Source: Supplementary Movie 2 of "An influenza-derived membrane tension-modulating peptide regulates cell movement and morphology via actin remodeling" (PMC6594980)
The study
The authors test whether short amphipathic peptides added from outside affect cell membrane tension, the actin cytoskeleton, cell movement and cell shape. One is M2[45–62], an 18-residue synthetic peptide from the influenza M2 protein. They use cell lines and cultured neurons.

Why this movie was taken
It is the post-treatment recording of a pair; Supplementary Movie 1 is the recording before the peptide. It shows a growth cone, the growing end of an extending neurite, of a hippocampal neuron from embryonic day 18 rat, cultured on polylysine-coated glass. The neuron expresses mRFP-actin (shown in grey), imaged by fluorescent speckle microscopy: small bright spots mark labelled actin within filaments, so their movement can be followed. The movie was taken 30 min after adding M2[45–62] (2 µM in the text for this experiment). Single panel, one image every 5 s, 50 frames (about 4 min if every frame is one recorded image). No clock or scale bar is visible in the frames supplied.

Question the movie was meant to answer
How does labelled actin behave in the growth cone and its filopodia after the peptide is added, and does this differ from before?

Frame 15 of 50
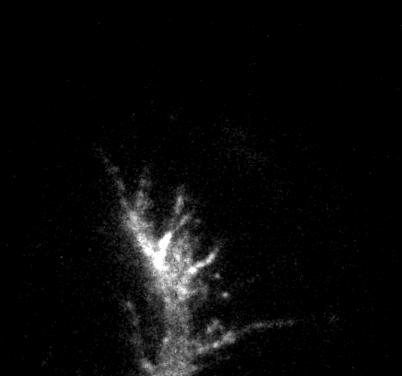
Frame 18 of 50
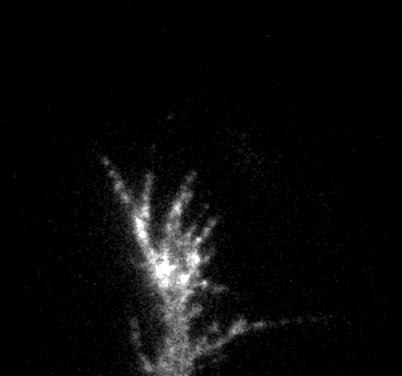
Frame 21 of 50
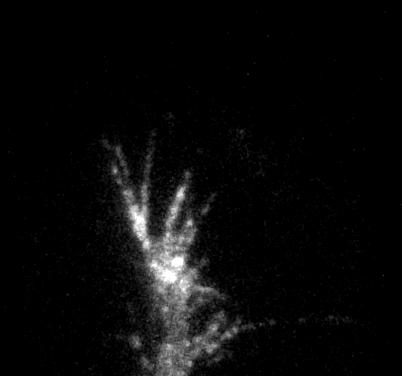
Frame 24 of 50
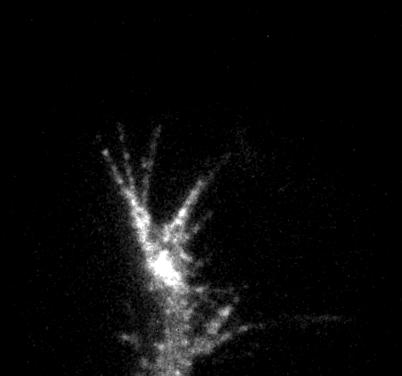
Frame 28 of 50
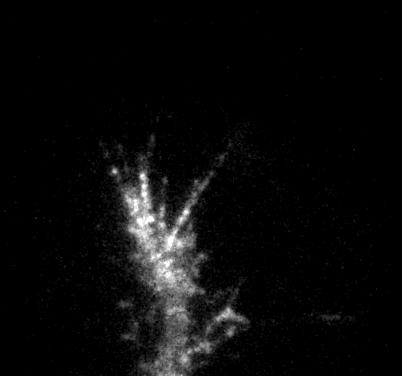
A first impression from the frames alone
A bright left-stem segment stays still for about 20 s while the prongs beyond it lengthen, then clear rearward flow appears nearby. Seen: in frames 17-21 the brightest segment of the left stem keeps almost the same position, perhaps shifting slightly forward, while the inner prong lengthens and a second outer prong separates. In frames 24-28 a speckle in the outermost prong of the same group slides rearward steadily. Established: an engaged adhesion clutch can slow retrograde flow and turn tip assembly into protrusion. Inference: this stem may have been locally clutched and later released, giving a stall-extend-slip cycle. A stationary bright segment could instead be an overlap zone where splayed bundles meet, staying in place while filaments pass through it.

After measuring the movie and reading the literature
Bright filopodium stem looks parked while actin flows
A bright patch at the base of a branched filopodium stays in place for about 20 s while its prongs grow, but actin spots in the prongs slide backward throughout, and the patch itself probably is a spot being refilled rather than a stalled one.

What could not be settled comes first. Whether actin inside the bright stem stops cannot be decided spot by spot: an unbiased linker finds 5 of 9 linked spots moving rearward in the window, no better than pairing unrelated frames (45%), and it fails in the same place later too. An adhesion clutch cannot be tested at all here, as there is no adhesion label or force reading.

The picture the first reader saw is real. In frames 17-21 the bright stem segment keeps its place, its centre drifting 4 px outward and its front edge 8 px outward, while the inner prong lengthens by roughly 9 px per frame and a second outer prong separates.

The story told about it does not hold. Rearward flow did not begin after the pause: in the prongs during those frames, 9 of 11 linked spots move rearward, median 3 px/frame, against 14 of 15 for the clear later case. Hand-linked prong spots give 4.0-4.6 px/frame and the later bead 5.6. Around the stem, three coarser measures also point rearward: two hand-linked lumps (3.9 and 5.2 px/frame), the dark gap behind the segment (2.8), and patch correlation in 4 of 4 pairs, mean 2.75. These are weaker, since the correlation peak is broad, the node is partly saturated, and the next pair gives -3 in the same window.

The likeliest account, about 65%, is a parked outline with moving contents: bundles meet at the fork, bring actin in at the front, and lose it at the back. The prongs grow because assembly at their tips exceeds flow. The balance of supply and loss is inferred.

A partial slowing remains possible: stem flow averages 2.75 px/frame against 5.2 before and 4.8 after (permutation p=0.016). But the window was chosen after looking, a third of all such windows in this movie are as slow, and recovery is gradual.

Movie 1, before the peptide, contains no comparable forked stem in the frames viewed; its filopodia flow rearward at about 6 px/frame. No peptide effect can be argued from one event.

Fig. 6e shows the same behaviour in the right filopodium of this growth cone: its tip extends while its actin flows back. My approximate scale gives 3-4.3 um/min, near the 4.5 um/min published for hippocampal growth cones on polylysine; grip and slip of adhesion receptors is also published. This is a useful warning about reading bright patches as speckles, but ordinary biology.

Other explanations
1) Partial clutch engagement slowing the stem (about 20%). For: 5.2 -> 2.75 -> 4.8 px/frame; published flow on netrin-1 is about half that on polylysine (2.3 vs 4.5 um/min). Against: a third of all windows are this slow; recovery is gradual (2-4 px/frame in 21-25), with no slip jump; prong spots keep flowing. Untested: no adhesion marker or force reading.
2) Full local stall, then release, the first reader's reading (about 5%). For: 17->18 is only 1 px (r=0.93) and 2 of 9 linked node spots are still. Against: prong flow 9 of 11, gap motion, patch correlation.
3) Apparent change from saturation, fixed outline, or sideways/vertical swing of the filopodium (about 10%). For: saturated node, single plane, negative pairs elsewhere when the stem restructures. Against: a synthetic parked outline was measured without bias, though it is simpler than the real node.

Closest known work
Nearest: PMC6594980 (source, passages and Fig. 6 opened): a filopodium extends while its actin flows rearward, in this same growth cone; differs in being the single right filopodium. Left as new: only that a forked stem can look parked meanwhile, in one event.
PMC10875621 (opened): mouse hippocampal growth cones, F-actin flow 4.5 um/min on polylysine, 2.3 on netrin-1; adhesion-receptor (DCC) spots grip or slip (15% grip on polylysine). Similar flow speed; it tracks the receptor, so it can show grip, which this movie cannot.
PMC6080949 (passages opened): mRFP-actin filopodial kymographs at 5 s and shootin1a-L1 clutch; no parked bright node in the passages read.
PMC9068697 (passages opened): cofilin-rich bases of growth-cone filopodia, bending and a presumed splitting bundle; relevant to base structure.
PMC5626553 (passages opened): cites Mallavarapu and Mitchison 1999 for tip assembly driving extension; that paper (PMC2169471) could not be opened.

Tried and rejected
Automatic spot linking inside the node: 5 of 9 rearward in the window, 7 of 16 after, null 45%, so uninformative there; over the whole movie 78 of 142 rearward, 40 forward, 24 still. Background haze as a fixed marker: too diffuse. Maximum-projection kymographs: saturated node unreadable. Lag-2 correlation gave +6 px in the node but a nearly flat profile, with +10 and -4 among pairs. Inner-prong patch correlation gave -10 and -3 for 17->18 and 18->19, possibly the growing tip; only 19-24 used (+2 to +5). Prong patch correlation for 20->21 gave -9. Tests that could not be run: paxillin/talin label, traction, many events.

